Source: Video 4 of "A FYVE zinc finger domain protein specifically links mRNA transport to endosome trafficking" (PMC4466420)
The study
The authors work with hyphae of the corn smut fungus Ustilago maydis, in which endosomes and mRNAs are transported along microtubules. They study Upa1, a protein with a PAM2 motif, ankyrin repeats, a FYVE domain (a type known to bind endosomal lipids) and a RING domain, and test where it localises and what it does.

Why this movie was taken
It is a drug-treatment test in the live imaging of Upa1. Strain AB33upa1-Gfp (hyphal growth is induced by changing the nitrogen source) expresses Upa1 fused to Gfp from its own locus. The hypha was treated for one hour with 50 µM benomyl, a drug that destabilises microtubules. Single panel, one fluorescence channel, shown inverted, so Gfp signal is dark on a light background. 63× objective, CCD camera; 150 frames, 200 ms exposure each; the printed clock runs from 0 to 29.8 s. Scale bar 10 µm.

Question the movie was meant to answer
How is Upa1-Gfp distributed, and how does its signal behave over time, in a hypha treated with a microtubule-destabilising drug?

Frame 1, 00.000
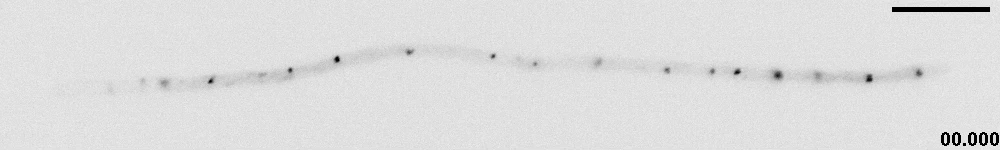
Upa1-Gfp in this hypha is gathered on discrete spots, roughly fifteen of them scattered along about 90 µm of cell, over a weak haze that is probably unbound protein in the cytoplasm. The spots are most likely endosomes, since Upa1 has a lipid-binding FYVE domain, although this single channel carries no membrane marker to prove it. Their uneven strength could mean different Upa1 loads, clustered endosomes, or spots lying out of focus.

In untreated U. maydis hyphae, early endosomes shuttle along microtubules, with kinesin-3 and dynein driving opposite directions at micrometres per second. They carry mRNA bound by the RNA-binding protein Rrm4, helping to distribute transcripts and proteins through a cell too long for diffusion to serve quickly. Upa1's PAM2 motif suggests a link to that RNA machinery, because such motifs bind MLLE domains like that of poly(A)-binding protein.

An hour of benomyl should have removed most of the tracks. The test separates two properties: whether Upa1 stays concentrated on its spots, and whether those spots still travel. This frame shows that focal Upa1 persists from near one end of the hypha to the other, without one dominant pile-up. It cannot yet show whether the spots are stalled.

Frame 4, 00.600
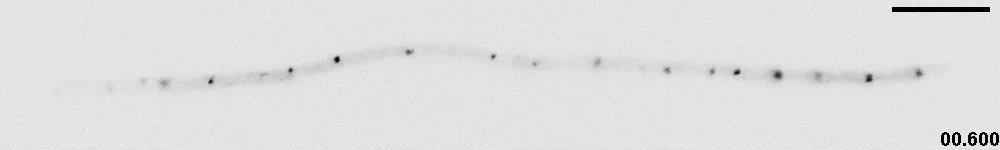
The Upa1-Gfp spots are standing still: over these 0.6 s every distinct spot along the hypha keeps its position and its spacing to its neighbours. The interval is short but informative, because an endosome driven by kinesin-3 or dynein at about 2 µm/s, a typical speed in untreated hyphae, would have covered roughly 1 µm, a shift easily seen at this scale. Not one of about fifteen spots does so, in either direction, which fits motors left without usable tracks after benomyl.

Upa1 also stays concentrated on the spots, with no visible loss into the cytoplasmic haze. Retention at the spots therefore does not appear to need ongoing movement, as expected if Upa1 is held there by membrane lipids or protein partners. Endosomes can also pause on intact microtubules, so the stall needs to last much longer to be convincing, and dim, fast carriers within the haze could still be missed.

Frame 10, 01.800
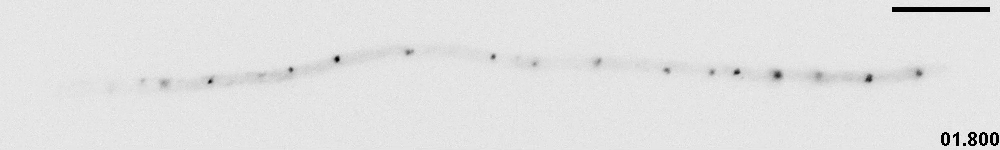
The Upa1-Gfp spots remain parked, now for 1.8 s in total, with each keeping its place along the hypha and roughly its strength. At about 2 µm/s a motor-driven endosome would have travelled some 2.4 µm in this interval alone, yet no spot leaves, arrives or crosses the gaps between neighbours. That makes bright shuttling carriers less likely, though very dim ones could still be lost in the haze.

The spots also barely wander. Small vesicles freed from microtubules might be expected to jitter by a few tenths of a micrometre over a second, so these are probably held by crowded cytoplasm, tethered to other structures or leftover microtubule fragments, or grouped into larger, slower clusters; this channel cannot separate those options. Upa1 shows no sign of leaving them, so the evidence still points to lost transport with preserved attachment.

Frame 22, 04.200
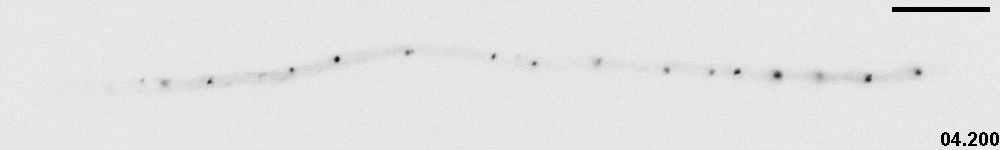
The Upa1-Gfp carriers are still not being transported: through another 2.4 s, long enough for a motor-driven endosome to cover about 5 µm, each spot holds its place relative to its neighbours and none crosses a gap. A stall of 4.2 s shared by every distinct spot along the hypha is harder to explain as chance pausing on intact microtubules, so loss of usable tracks after benomyl remains the better reading.

One faint, blurred spot near the middle of the hypha becomes more compact and darker without shifting along the cell, while most neighbours look unchanged. This carrier probably drifted slightly in depth into the focal plane, so the spots may retain small local motion even though long-range travel has stopped. Extra Upa1 binding or a tighter cluster would look similar in this channel. Elsewhere Upa1 stays on its spots, with no sign of release into the cytoplasm.

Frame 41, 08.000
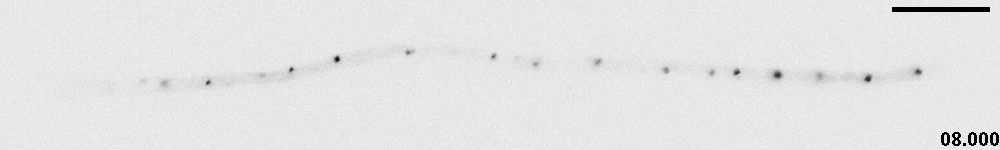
The Upa1-Gfp carriers stay parked for another 3.8 s, long enough for a motor-driven endosome to travel more than 7 µm, yet the spots keep their order and spacing and none crosses a gap. At most, individual spots shift by a tenth or two of a micrometre, so any remaining motion is local. That strengthens the case for lost tracks over chance pausing.

Two neighbours near the middle of the hypha change in opposite ways. One that was compact at 4.2 s turns fainter and more diffuse within about 1.5 s and stays so, while the next gradually sharpens. Neither a whole-cell focus shift nor bleaching would do this, so the carriers probably drift independently in depth within the hypha, though local gain or loss of Upa1 cannot be excluded. The cytoplasmic haze has meanwhile faded to about 60% of its starting level, together with the surroundings outside the cell, which is mostly bleaching. The spots together keep more than 90% of their signal above that haze, so nothing suggests that Upa1 is moving from carriers into the cytoplasm.

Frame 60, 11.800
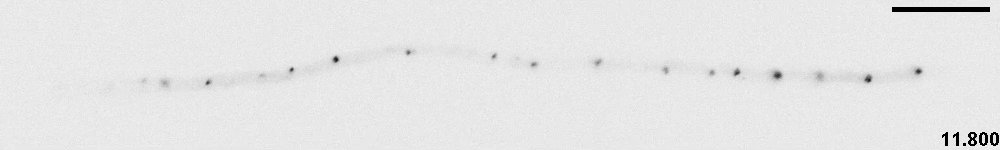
The Upa1-Gfp carriers have now gone 11.8 s without directed transport. Spots keep their order and spacing along the hypha, and none crosses a gap. Their confinement is tight, with shifts of about 0.2 µm or less over 3.8 s, far below what a small vesicle diffusing freely in watery fluid would show. Crowding or tethering probably holds them. In other work on *U. maydis*, moving endosomes help stir the cytoplasm, so losing microtubule traffic may also remove the forces that jostle parked organelles.

One mid-hypha carrier that was diffuse at 8.0 s becomes compact by about 11.2 s, with a shift of only about 0.2 µm. It is apparently the one that faded earlier; such recovery makes permanent Upa1 release from it less likely and favours slow drift through the focal plane, though rebinding or tighter clustering is possible. Elsewhere Upa1 remains on its spots, so its attachment continues to outlast transport.

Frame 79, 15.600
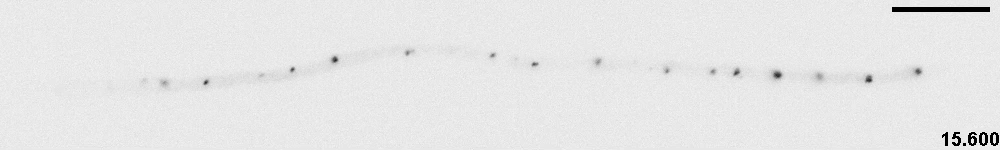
The Upa1-Gfp carriers remain stranded, now for 15.6 s. None crosses a gap in this 3.8 s, and the largest shifts are about 0.2 µm. Some carriers creep in opposite directions along the hypha, so this is movement of individual carriers in the cytoplasm, not cytoplasmic flow or movement of the whole cell. One is more persistent than the rest: the third distinct carrier from the weakly labelled end creeps another 0.2 µm toward that end and has now gone about half a micrometre the same way since the start. At about 0.03 µm/s this is far too slow for a normal kinesin-3 or dynein run, but slow pulling remains possible.

Two carriers change in form. The mid-hypha one that recently became compact gains signal and by 15.6 s looks like two touching points. The carrier nearest the strongly labelled end is compact at 11.8 s, then becomes paler and slightly lobed within about a second and stays that way. Several small endosomes held together and slowly rearranging could produce both, which would also help explain the poor mobility of the spots. The lobes are close to the optical resolution limit, however, so single carriers tilting or drifting in depth are also possible.

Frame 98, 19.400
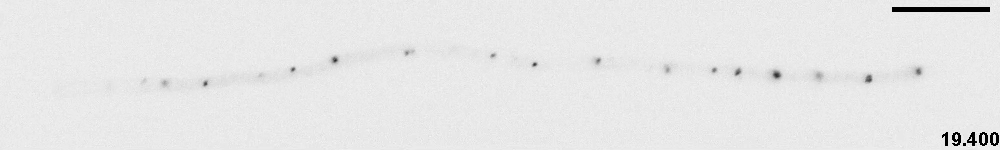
The Upa1-Gfp carriers stay stranded for another 3.8 s, keeping their order and spacing with no crossings. Over the 19.4 s so far, a carrier moving steadily at about 2 µm/s would have covered nearly 40 µm, close to half the visible hypha. The largest shift here is about 0.2 µm, by one of two close neighbours. Over a few seconds a typical carrier wanders along the hypha as if its diffusion coefficient were only about 0.0005 µm²/s, thousands of times below that of a 100 to 200 nm vesicle in water, so crowding, tethering or clustering probably still restrains them.

The mid-hypha carrier that looked double draws into one compact, stronger point by about 19 s, as a pair lining up in depth or coming together would. Farther along, another becomes paler and more diffuse by about 17.6 s while its neighbour sharpens slightly, again fitting independent drift in depth. The end carrier keeps its place while its outline alters subtly, too little to settle whether it is a cluster. Upa1 remains focal throughout, so its retention does not require transport, although without an untreated hypha here the stall cannot be pinned on benomyl from this movie alone.

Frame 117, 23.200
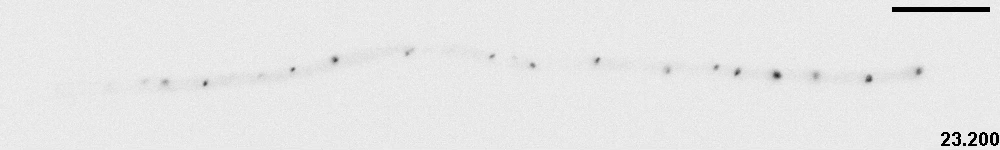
The Upa1-Gfp carriers stay stranded for a further 3.8 s, with the same order along the hypha and no crossings. The two largest displacements are gradual creeps of about 0.3 µm, each by a weaker carrier toward a strongly labelled neighbour: a diffuse one moves along the hypha, and another moves the opposite way along it while also crossing its width. They average below 0.1 µm/s, more than twenty times slower than typical motor-driven transport, while carriers between and around them stay put. Such small, uncoordinated shifts rule out flow and fit restrained wandering, although slow pulling by some other cytoskeletal element, such as actin, cannot be excluded over so short a distance.

In mid-hypha, one carrier pales while the next becomes more compact, again probably from independent drift in depth. The end carrier keeps its shape and strength, adding nothing to the cluster idea. Upa1 remains focal overall, with no rise in the cytoplasmic haze that would suggest release.

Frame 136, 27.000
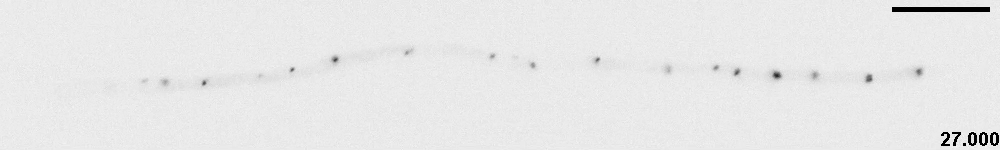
The Upa1-Gfp carriers did not visibly change their behaviour over these 3.8 s: each keeps its place within about 0.1 to 0.2 µm, none crosses a gap, and the creeps of the previous interval slow down without building into a run. The exception to aimless wandering is still the third distinct carrier from the weakly labelled end, which adds about 0.1 µm in its usual direction and has now gone almost 0.7 µm toward that end. Slow pulling of this one carrier, by actin or a leftover microtubule, therefore stays possible. By 27 s, steady transport at about 2 µm/s would have covered some 54 µm, more than half the visible hypha.

Upa1 stays focal on strongly and weakly labelled carriers alike, so its retention still does not appear to need movement. Lost microtubule tracks remain the simplest explanation, but a general fall in cell energy could also stop motors, and in yeast it makes the cytoplasm stiffer [PMC4850707]. This movie cannot exclude that. If mRNA is still bound to these carriers, it is probably stranded with them, though no RNA or Rrm4 is labelled here.

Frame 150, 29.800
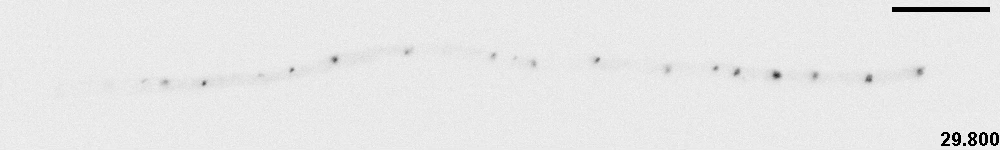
The Upa1-Gfp carriers end the movie as they began, stranded. In these last 2.8 s each keeps its place within about 0.2 µm and none crosses a gap. Two mid-hypha carriers turn gradually paler and softer without leaving their places, again probably from drift in depth on top of bleaching. The end carrier's outline flickers only slightly, so whether it is a cluster stays unsettled.

Over the full 29.8 s, Upa1 remains focal and no carrier makes a motor-like run, although steady transport at about 2 µm/s would have covered nearly 60 µm; the farthest-moving distinct carrier crept about 0.7 µm. The haze has faded to roughly a third of its starting level, while the spots together keep nearly 80% of their signal above it. Bleaching could mask a small release, but a large transfer of Upa1 from spots to cytoplasm would have done the reverse. Upa1's concentration there thus does not depend on continuing transport, while long-range movement probably needs microtubules. Individual Upa1 molecules could still exchange with the cytoplasm at a steady balance, which photobleaching recovery would test. An untreated hypha, plus endosome and microtubule markers, would show whether these are endosomes stalled by loss of their tracks.

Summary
In untreated *U. maydis* hyphae, kinesin-3 and dynein move early endosomes along microtubules, carrying mRNA with them. Upa1 is known to sit on these endosomes through its FYVE domain [PMC9249222]. Here, after an hour of benomyl, Upa1-Gfp is concentrated on about fifteen carriers spread along some 90 µm of hypha, over a weak cytoplasmic haze (0 s). Within 4.2 s they are plainly not shuttling, and through 29.8 s they keep their order, with none crossing a gap. Steady transport at 2 µm/s would have covered nearly 60 µm.

Most carriers move only a few tenths of a micrometre; one creeps about 0.7 µm in a single direction. Some mid-hypha carriers sharpen or pale independently, as between 4.2 and 19.4 s, probably by drifting in depth. Upa1 remains focal: the haze fades to about a third while the carriers together keep nearly 80% of their signal above it, so there is no sign of large release. The carriers are probably stranded without tracks.

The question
Upa1-Gfp is distributed as discrete foci along the hypha, over a weak cytoplasmic haze, and these foci stay nearly stationary. The frames at 0, 4.2, 11.8, 23.2 and 29.8 s show the same carriers in the same order, without long-range runs or large loss of Upa1. This answers the descriptive question clearly. Dim runners are unlikely too, since a carrier moving at 2 µm/s with about a quarter of the signal of the faintest distinct spots would have stood out. In the study's untreated companion movie, Upa1-Gfp carriers run both ways, mostly at 1 to 2.5 µm/s, so the contrast supports a benomyl effect. The causal question is answered only partly: this is one hypha, without a microtubule or endosome marker, and reduced cell energy could also stop transport. Persistent foci show that Upa1 accumulation outlasts movement.

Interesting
1. The third distinct carrier from the weakly labelled end creeps about 0.7 µm toward that end between 0 and 29.8 s, roughly 0.02 µm/s, while neighbours move less, some the other way. In benomyl-treated *U. maydis*, peroxisomes drift toward the growing tip through actin and myosin-5, but the drift estimated without kinesin-3 is some fifty times slower [PMC4895713]. Local actin pulling, residual microtubules, local cytoplasmic deformation or chance could cause this creep. I am confident of the displacement, not its cause. Long tracking with labelled microtubules, and latrunculin added to benomyl, would test it.

2. Two other carriers move 0.4 to 0.5 µm toward a more strongly labelled neighbour, mainly between about 18 and 24 s. One of them had first moved 0.2 µm away, so steady attraction is doubtful. This could be an early step in clustering, but chance is quite possible (low confidence). Longer movies of many hyphae, with measured pair distances and two-colour endosome markers, would show whether approach is favoured.

3. Carriers differ greatly in Upa1 signal, and a few look lobed or briefly double, as one mid-hypha carrier does at 15.6 s. Strong ones may be endosome clusters or carry more Upa1, although depth affects the weaker ones (moderate confidence). Super-resolution or electron microscopy with an independent membrane marker would distinguish these.

